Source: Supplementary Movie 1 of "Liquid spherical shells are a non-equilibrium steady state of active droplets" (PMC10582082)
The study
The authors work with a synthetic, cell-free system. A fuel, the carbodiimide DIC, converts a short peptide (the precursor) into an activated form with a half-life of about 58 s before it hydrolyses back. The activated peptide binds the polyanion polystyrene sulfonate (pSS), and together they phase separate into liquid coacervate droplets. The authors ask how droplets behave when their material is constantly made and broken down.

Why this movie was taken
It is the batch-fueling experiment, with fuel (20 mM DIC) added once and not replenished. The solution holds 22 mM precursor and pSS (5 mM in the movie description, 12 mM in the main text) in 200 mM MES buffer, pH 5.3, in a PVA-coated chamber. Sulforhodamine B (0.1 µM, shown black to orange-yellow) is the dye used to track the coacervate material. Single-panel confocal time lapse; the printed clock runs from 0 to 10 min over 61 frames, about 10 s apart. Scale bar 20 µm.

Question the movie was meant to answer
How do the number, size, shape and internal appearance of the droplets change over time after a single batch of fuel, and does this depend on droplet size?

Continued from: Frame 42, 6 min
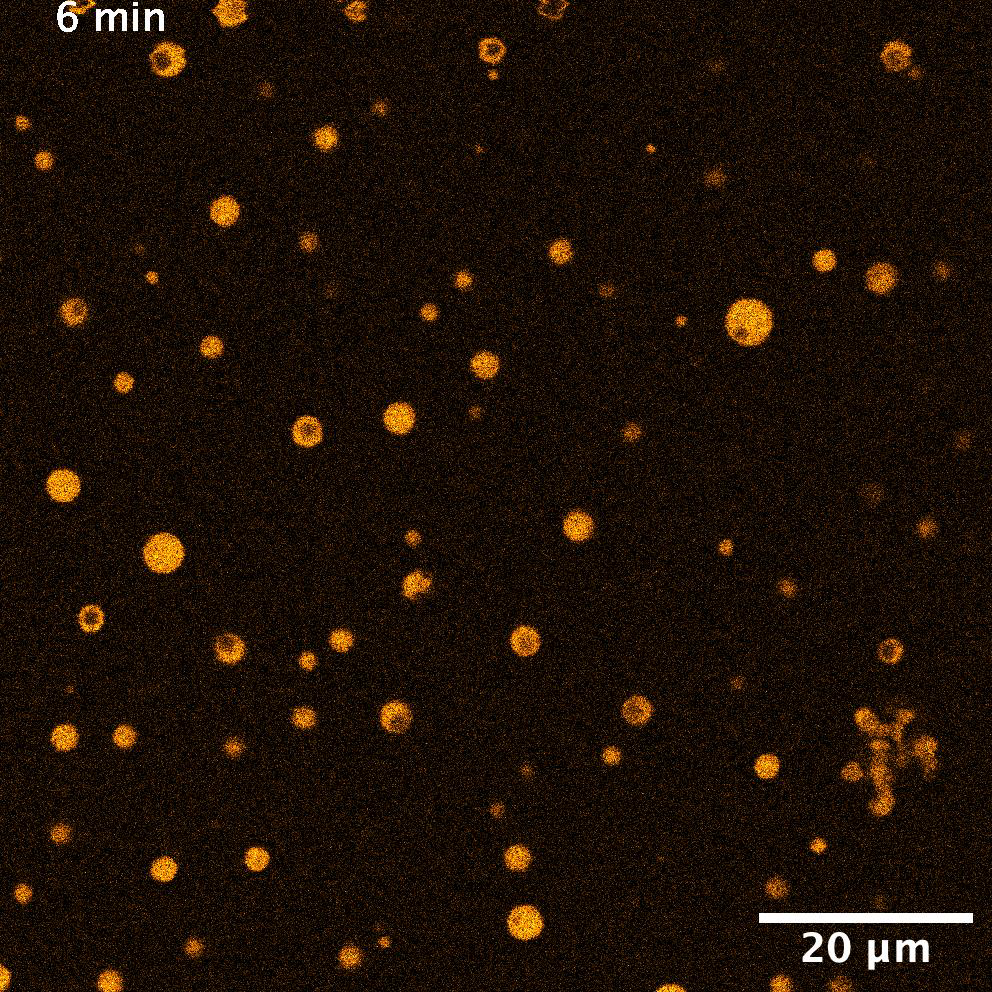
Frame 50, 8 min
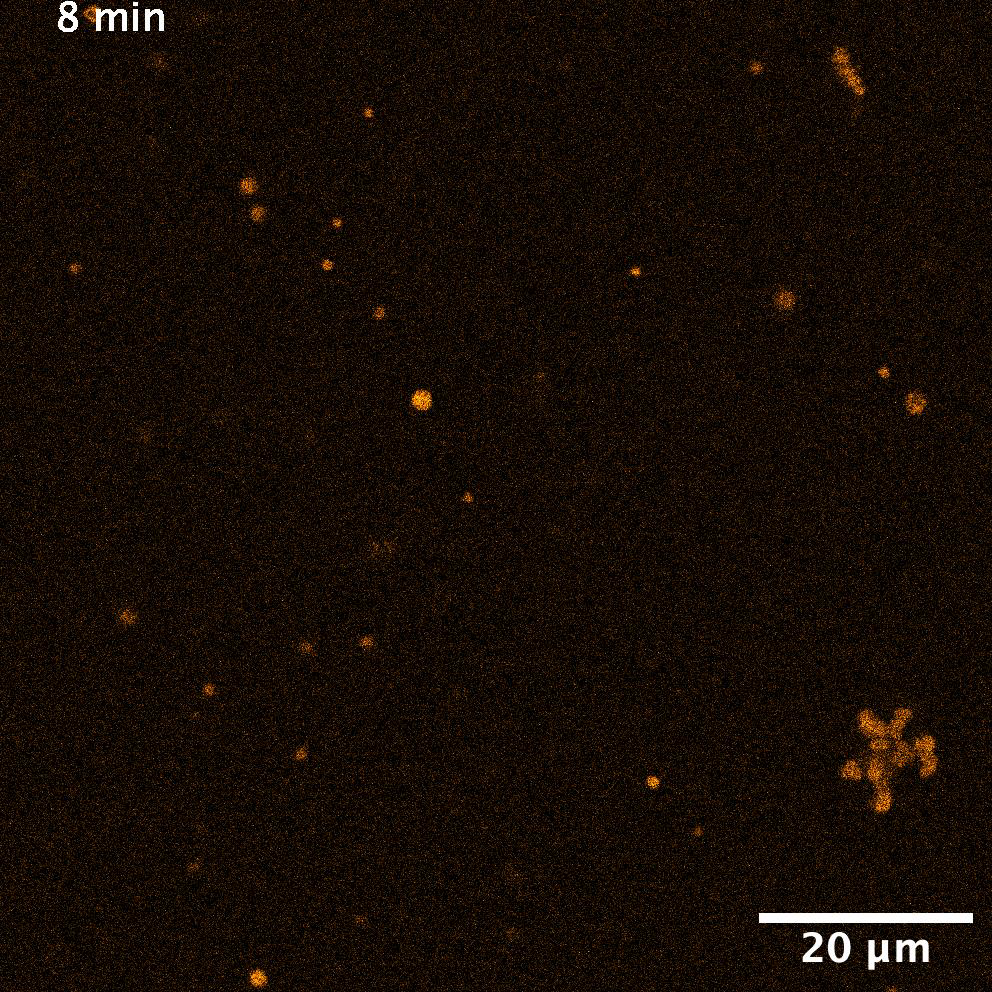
With almost no activation left, hydrolysis is dissolving the population. Roughly 65 visible droplets fell to about 20 in some 80 s, none wider than about 2 µm. The former largest droplet lost its small vacuole and shrank from about 4.5 to 2.7 µm before turning dim and soft-edged in the last 10 s, probably by leaving the focal plane. A filled neighbour of about 4 µm likewise reached 2.2 µm before dimming. While still in focus they kept about a fifth of their volume, less than the two-fifths unreplenished decay predicts over 70 s. A sharply focused droplet went from about 3 to 2.1 µm, near the third or so expected over the whole interval, so faster-than-hydrolysis collapse is not universal. It stayed bright, suggesting that coacervate dissolves mainly by shrinking rather than by becoming more dilute.

Thin shells of about 3 µm were still present partway through, and a ring of about 2 µm only some 10 s before the end, so internal cavities outlast much of the collapse even though few are in focus now.

The notched droplet never rounded but became a dim, irregular remnant, weakening my slow-rounding idea. The branched cluster barely changed, and a similar elongated body drifted in; both are probably solid-like material that no longer depends on fuel.

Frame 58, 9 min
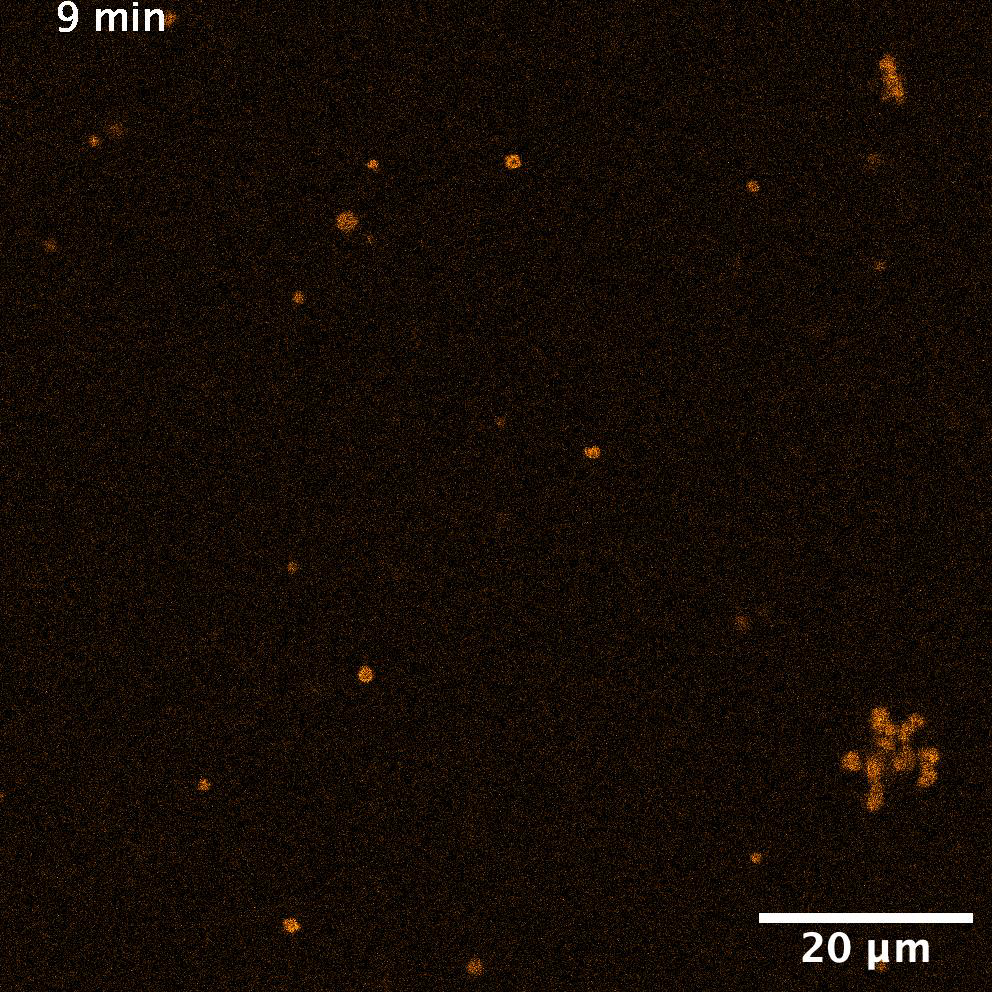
The steep fall in number has given way to a slow tail, and further shrinkage of the last peptide-pSS bodies cannot be resolved. About 15-25 compact bodies remain, after a tally that fluctuated from frame to frame as they drift through the focal plane. Most move too far to match individually. The sharpest are about 1.4-1.6 µm wide, against about 2 µm some 80 s earlier, and somewhat dimmer. Unreplenished decay would produce a similar narrowing, but different bodies come into focus each time, so this does not measure a rate.

One body of about 1.4 µm is a ring with a dark centre, another is notched, and a ring of nearly 2 µm had come into focus earlier in this interval. These may be late shells still enclosing dilute phase, or hollow solid residues.

The branched cluster keeps its size and lobes, and the elongated body turned without rounding up. A granular clump of about 2 µm moved in and out of focus close to where the notched droplet had been, so it is probably what that droplet left behind. These look solid-like and fuel-independent, and some remaining specks may be the same, which would explain the slow tail.

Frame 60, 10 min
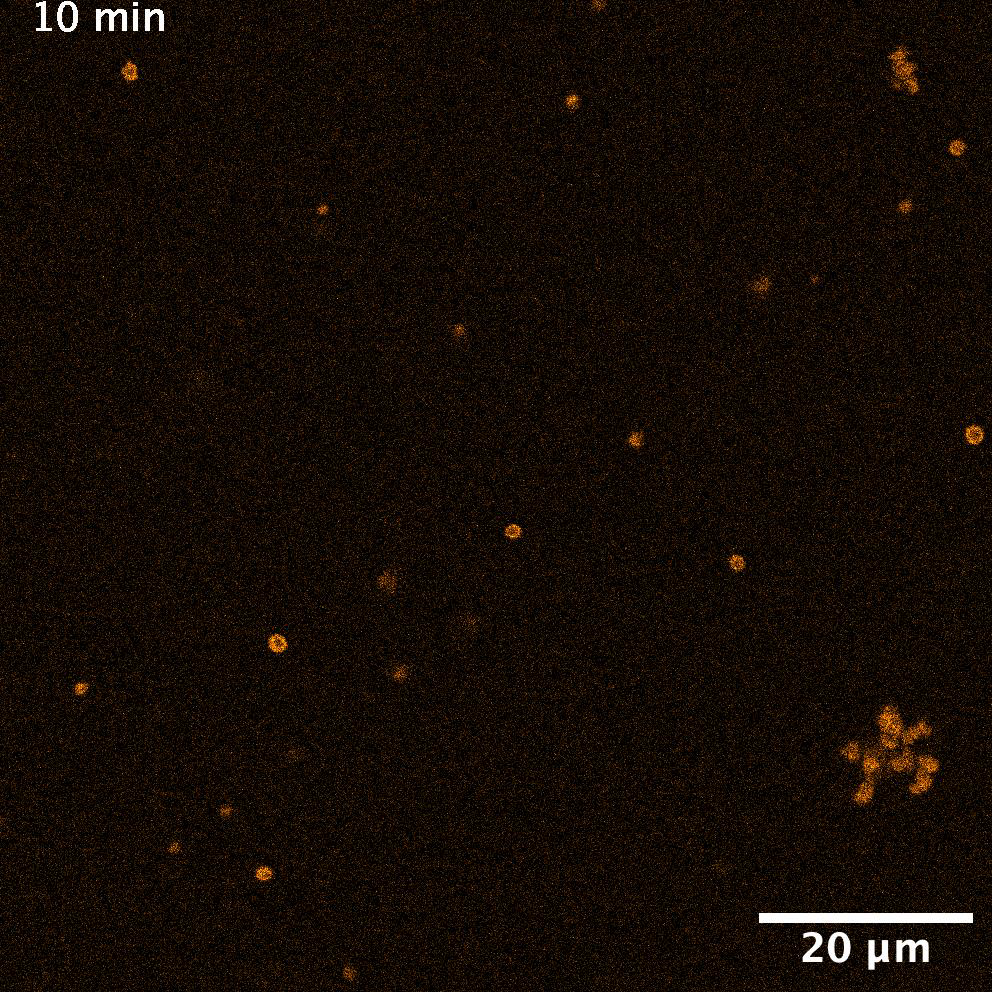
The peptide-pSS system stays in its slow tail, with no clear further loss over about 20 s. About 20 compact bodies are still visible, though they drift too far between frames to follow individually. The sharpest are now about 1.5-1.9 µm wide, and one slightly over 2 µm passed through the plane. Which bodies happen to be in focus therefore sets the apparent size more than hydrolysis does over this time.

Several bodies are now rings with dark centres. They may be coacervate shells still holding dilute phase, or stiff residues that persist after hydrolysis; dye adsorbed on a solid surface could look similar. The branched cluster and elongated body remain lobed and unrounded, consistent with fuel-independent solid.

Across the movie, then, one fuel dose supported fusion first, then shrinkage. Large droplets began vacuolating and expelling dilute phase while small ones mostly shrank evenly filled, a size dependence that blurred late.

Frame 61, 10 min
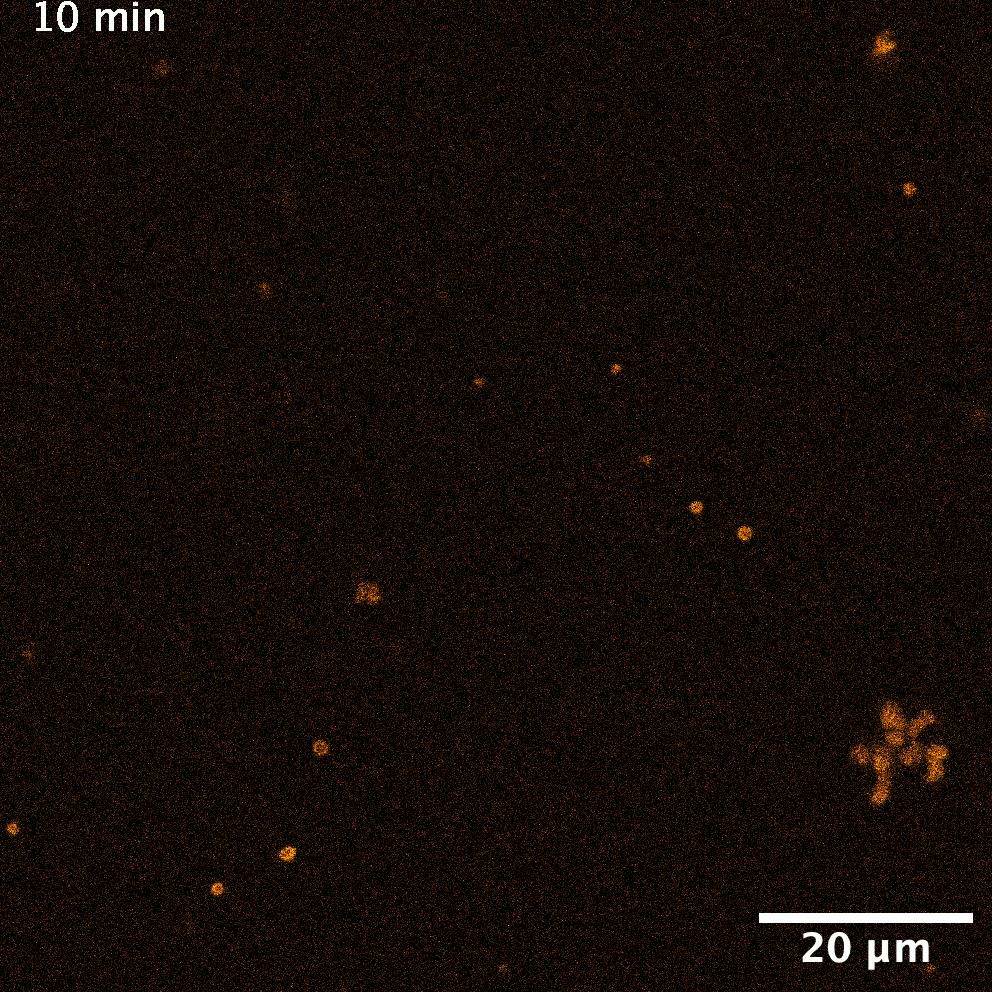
The peptide-pSS system shows no resolvable change over this last interval of about 10 s. Unreplenished decay would narrow a droplet by only about 4% in that time, so the lack of change does not show that hydrolysis has stopped. About 15 compact bodies remain in view, and the sharpest are about 1.3-1.6 µm wide, slightly below the previous range, but drift brings different ones into focus.

Dark centres are less obvious than in the previous frame, with one small ring still visible, so I cannot tell whether shells closed or left the plane. If replenishment ended near 4 min, roughly six half-lives leave under 2% of the activated peptide. Volume following that decay would turn a 5-6 µm droplet into one of about 1.4 µm, so some bodies may be true remnants, although a solubility threshold should have dissolved them sooner.

The branched cluster stays lobed. A patchy clump of about 2 µm is again in focus close to where a vacuolated droplet turned notched near 6 min. It is probably the fuel-independent residue of that droplet, although it was not in focus in every frame between.

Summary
A single dose of DIC activates the peptide, which condenses with pSS into liquid coacervate; hydrolysis continually removes activated peptide, so droplets persist only while fuel replaces it. From 0 to 2 min, well over a hundred droplets, up to about 11 µm wide, coarsened by fusion, and coacervate came to fill about 45% of the imaged plane, up from 35%. Touching pairs rounded up within about 10-20 s and the larger unmerged droplets kept their size, so activation probably balanced hydrolysis in them, while droplets below about 5 µm narrowed by a few percent from 1-2 min. Near 3 min all sizes narrowed and the larger droplets formed internal vacuoles, probably because lost material could not diffuse out fast enough and dilute phase nucleated inside, as proposed for related peptide-RNA droplets (PMC7560875). From 4 to 6 min, vacuoles merged, grew and vanished, often as the droplet abruptly contracted, which fits bursting and resealing; some refilled. From 3 to 5 min smaller filled droplets shrank at about the unreplenished rate or slightly faster, as hydrolysis-limited decay predicts (PMC9400878), and many then collapsed faster, perhaps near the phase-separation threshold. About 65 droplets remained near 7 min and 20-30 compact bodies just after 8 min. A slow tail at 9-10 min left about 15-20, some probably residue rather than live coacervate.

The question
The movie answers the question partly. Number fell by about a quarter through fusion in the first 2 min, held near 110-120 until about 5 min, then fell steeply through dissolution (6-8 min). Sizes rose until about 2 min and fell clearly from about 3 min. Most droplets stayed round, apart from fusion intermediates and notched or angular bodies near 6 min. Interiors were uniform at 0-2 min and vacuolated most clearly from late 3 to about 6 min. Breakdown depended on initial size: at 3 min droplets above about 7 µm vacuolated while almost all smaller ones shrank evenly filled. The frames at 3 and 4 min show this best. The paper's companion movie with half the fuel supports it: droplets stayed below about 5 µm, formed no shells and dissolved almost completely. No fixed threshold held, since vacuoles reached 5 µm droplets by 5 min and 3 µm ones by the end of 6 min. One focal plane, which probably cuts large droplets away from their equators, drift and the lack of a direct fuel measurement leave the cause and the late counts uncertain.

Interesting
1. Large droplets refill after purging. The largest emptied its cavity near 4 min, looked uniform, then vacuolated again by 5 min, starting as diffuse dark patches. Hydrolysis may repeatedly supersaturate the interior; in the paper's continuously fuelled movie, a much larger droplet likewise dims gradually at its centre before hollowing, but keeps its shell. I am fairly sure of the cycle, less of the rupture mechanism. Fast z-stacks with labelled peptide and labelled pSS would show whether shells open and what leaves.

2. A branched cluster never rounded and outlasted nearly all droplets, still lobed at 10 min. A droplet wetted it near 4 min and that coating disappeared by 5 min, leaving the scaffold. It may be gelled coacervate, or precipitate such as the urea by-product wetted by coacervate. I am confident it is not a simple liquid, unsure of its composition. FRAP, Raman imaging and a no-pSS control would help.

3. Some late bodies were notched, angular or ring-shaped, including rings at 10 min, and one vacuolated droplet that turned notched probably left a granular clump still present at the end. The half-fuel movie leaves almost nothing, so residue may come from collapsed shells or from more by-product. Shells may stiffen as composition changes, or dye may coat residues. I am unsure, because the bodies are near the resolution limit. Super-resolution imaging, late FRAP and refuelling would test whether they are still liquid and responsive.

